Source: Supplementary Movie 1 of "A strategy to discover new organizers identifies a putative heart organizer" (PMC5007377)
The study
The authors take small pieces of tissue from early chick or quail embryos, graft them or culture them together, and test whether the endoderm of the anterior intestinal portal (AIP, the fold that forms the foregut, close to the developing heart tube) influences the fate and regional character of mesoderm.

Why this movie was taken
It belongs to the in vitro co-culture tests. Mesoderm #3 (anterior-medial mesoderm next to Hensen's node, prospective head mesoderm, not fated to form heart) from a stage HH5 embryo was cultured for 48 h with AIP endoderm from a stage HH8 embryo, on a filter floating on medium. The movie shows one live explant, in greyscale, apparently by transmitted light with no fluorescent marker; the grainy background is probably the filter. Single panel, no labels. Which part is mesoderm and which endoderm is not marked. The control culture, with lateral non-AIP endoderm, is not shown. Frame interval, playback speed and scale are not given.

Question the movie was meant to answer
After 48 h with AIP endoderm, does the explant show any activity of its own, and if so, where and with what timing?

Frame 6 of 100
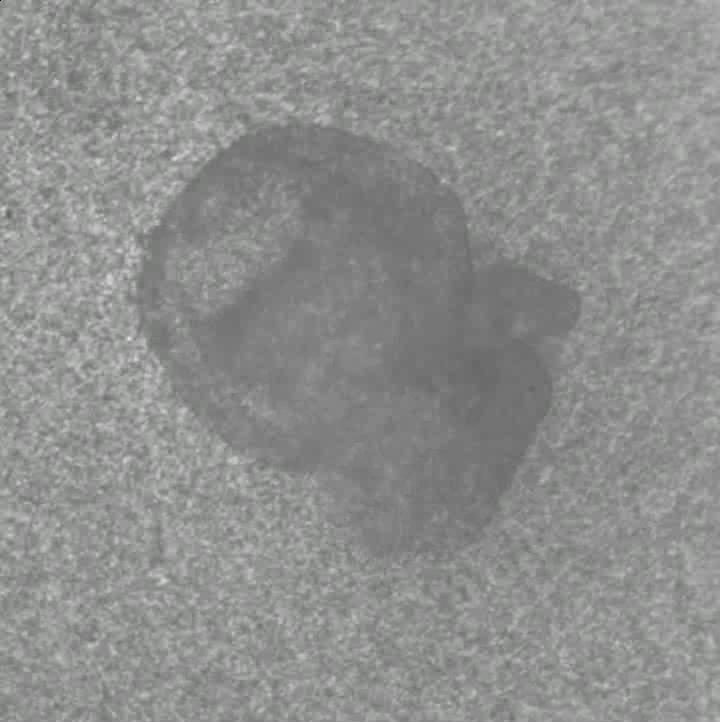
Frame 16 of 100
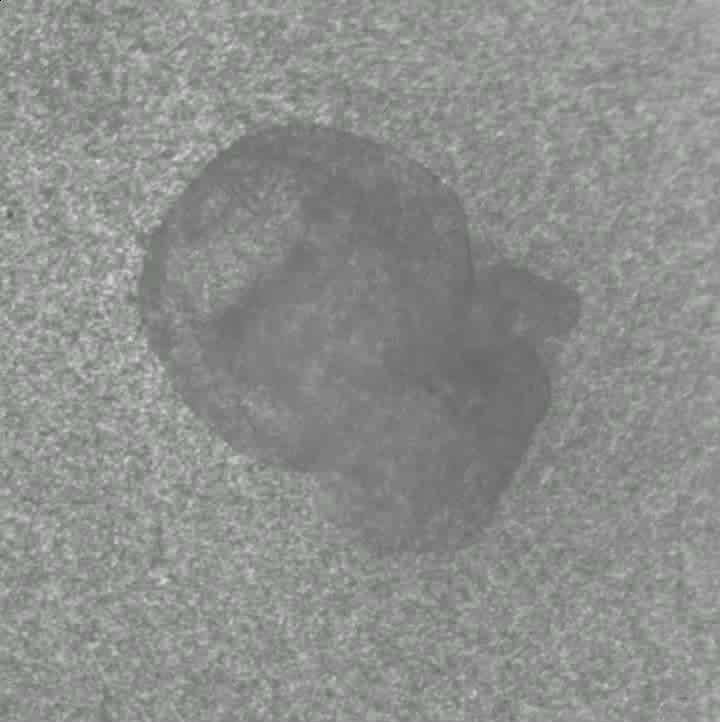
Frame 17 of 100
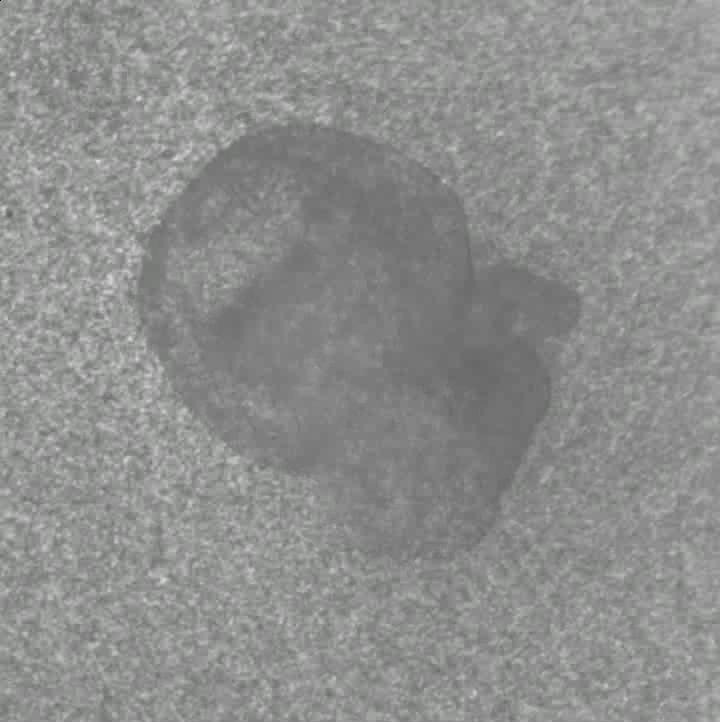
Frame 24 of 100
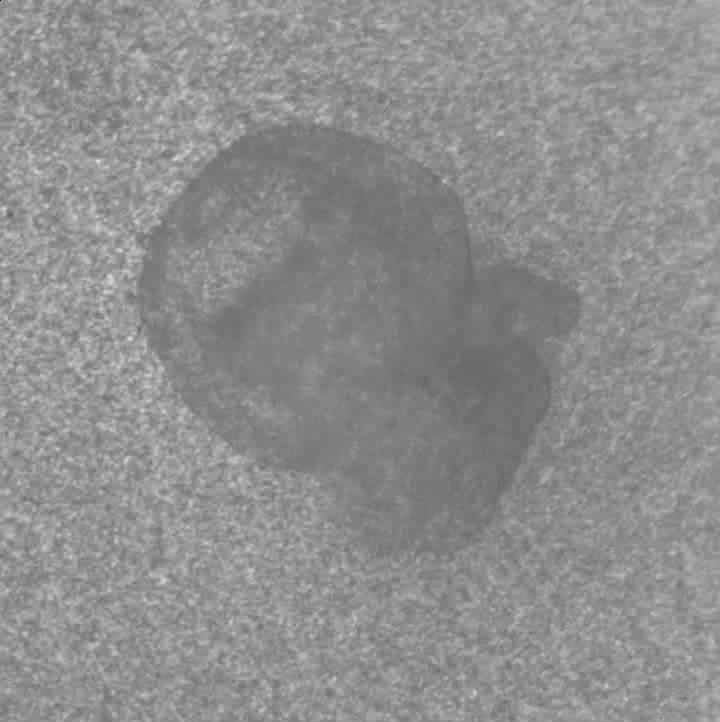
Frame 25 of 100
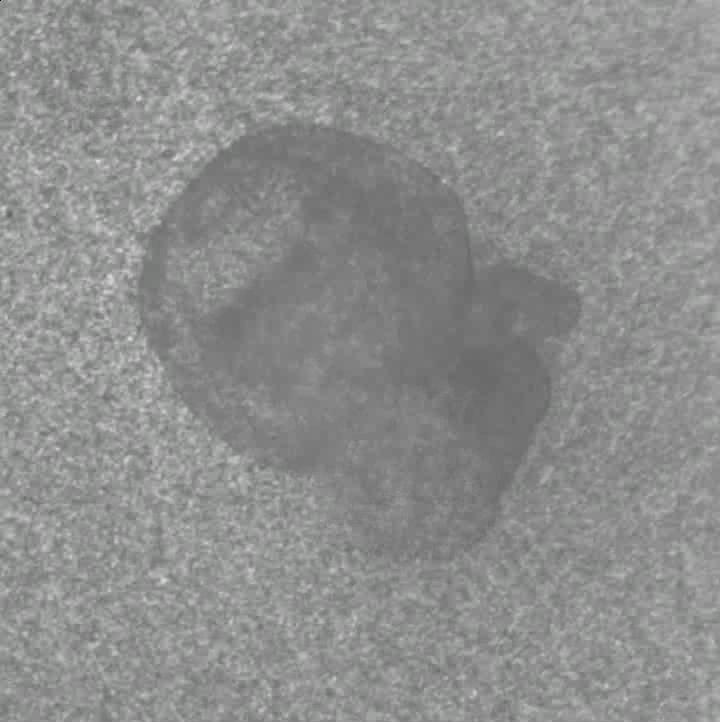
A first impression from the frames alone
An irregular record may hide one faster rhythm of about four to five frames. From the notes: pooled events fall at 6, 11, 16, 24, 32, 48, 57, 60, 64, 67, 72, 81, 85, 90, 94 and 99. Their intervals are 5, 5, 8, 8, 16, 9, 3, 4, 3, 5, 9, 4, 5, 4 and 5 frames. Most are near four to five frames or a multiple of that, and the last five events are almost evenly spaced. Inference: one pacemaker may fire throughout, with some beats failing to recruit the whole patch, blocked, or missed between frames. That would change the reading from an erratic pacemaker to a steadier pacemaker with unreliable output. With one-frame timing error and multiples allowed, a common unit is easy to fit by chance.

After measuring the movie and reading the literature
Irregular beats, but no proven hidden rhythm
In one cultured piece of chick embryo that beats after contact with foregut tissue, 15 movements hold up (8 strong, 7 weak), their timing fits one hidden steady rhythm no better than chance, and in 4 of the 7 weak ones the movement is concentrated in the tip of the beating lobe.

The tests that would decide this, fast calcium or voltage recording and repeat explants, cannot be run: there is one movie, no time scale and no control culture. Within it, the beats are real, the hidden rhythm is not supported, and the weak twitches have a spatial feature worth noting.

The explant is prospective head mesoderm that, after two days with foregut-portal endoderm, contracts. A blind measure in its lobe recovers 15 of 16 listed events: all eight strong ones and seven of eight weak ones; frame 94 is at noise level. The file has keyframes every 15 frames and slow drift, but strong events share one motion pattern absent from the background and upper explant. Each event fills one frame, so beats could have been missed.

A unit of 'four to five frames or a multiple' accepts 4-5, 8-10, 12-15 and 16-20, hence almost any long interval, so agreement by eye is weak evidence. Against random times with the same minimum gap, a global comb gives p = 0.41; interval measures give 0.07-0.17, and 0.22-0.35 without the two weakest events. Strong beats alone show no unit, and weak events do not lie on the strong beats' comb (p = 0.76). Simulated pacemakers with 0.3-frame jitter are found in 79-100% of runs, with 0.6-frame jitter in only 26-80%. A precise clock is therefore unlikely; a loose one is open. The near-even last four intervals (p = 0.056) speak for the first reader but were picked afterwards.

In 4 of 7 accepted weak events (57, 64, 72, 90) movement is concentrated in the lobe tip, with tip/body ratios of 3.8-6.7 against 1.5-2.1 in full beats. Body movement is undetectable in two and small but real in two; the other three weak events (11, 67, 85) involve the body. Shrinking full beats and adding a codec-like threshold never gives more than 2.75. So these are not just small full beats. That excitation stayed local is inferred; a wave starting at the tip and caught early would look the same.

The paper reports beating with AIP and not with control, but in the text read no rate or interval, and no figure or supplement I opened plots timing. Its patchy NPPB and non-significant SHOX2 would suit patchy muscle without a mature pacemaker region, an inference only. Irregular intervals and failed entrainment are documented in chick heart fragments, and pauses and shifting origins in mouse and rat cultures. This is one more example of familiar behaviour.

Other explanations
(1) One pacemaker of about 4-5 frames with dropped or unrecruited beats (the finding). FOR: best local unit 4.24 frames (p 0.07-0.08); near-even final run. AGAINST: strong beats do not fit it; weak beats are not on the strong comb (p 0.76, but the strong comb itself is poorly defined, so this test is weak); jitter of 0.3 frame or less would be detected in at least 79% of simulations. About 0.12, nearly all with jitter of half a frame or more.
(2) Sampling: contraction is shorter than about a frame, so beats are missed and a weak event is a flank, or the start of a wave at the tip. FOR: all events single-frame; some undersampled jittered trains give a similar count without close pairs. AGAINST: a strictly periodic train gives at most three interval values (six seen); tip events are not scaled full beats. A travelling wave is NOT excluded. About 0.2 as main cause.
(3) Separate focus in the tip. FOR: tip-concentrated pattern. AGAINST: intermediate events (11, 67, 85). About 0.06.
(4) Codec or stage artefact. AGAINST: simulated coding threshold does not make the tip pattern; upper explant and background do not share the movement. About 0.02; open for frame 94.

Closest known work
Nearest, opened at passages: PMC7552607. Same: sub-mm chick-embryo heart fragments on porous filters, ventricular intervals that fluctuate broadly (2-9 s in a pair), partial or 1:n entrainment. Different: real heart tissue, known time scale, paired fragments.
PMC9541716 (opened at passages): murine ventricular cultures with irregular intervals, long pauses and shifting origin.
PMC4452796 (opened at passages): neonatal rat monolayers with pauses between bursts.
PMC5059139 (opened at passages): mouse first contractions and earlier single-cell asynchronous calcium events.
PMC8920264 (not opened; abstract only): pacemaker shifts in stem-cell cardiomyocytes.
Left as new: only that one AIP-induced explant shows irregular beats of two spatial extents; I found no rhythm analysis of such tissue in 10 or fewer searches of open papers.

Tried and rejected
First tracking attempt failed on a library argument, replaced in a check. My first draft called four weak events tip-only; the noise-floor test shows this holds strictly for two (72, 90), so the claim is narrowed to tip-concentrated. Amplitude against preceding interval: rho 0.22, p 0.44; strong versus weak p 0.14; against following interval: rho 0.15, p 0.60. Post hoc and not claimed: 7 of 8 listed weak events come after frame 50; strong amplitude rises with time (rho 0.81, p 0.015), possibly drift or focus. The nulls take their 3-frame minimum gap from the data. Tests that cannot be run here: high-speed video, calcium or voltage imaging, the control culture, other explants, conversion to seconds.

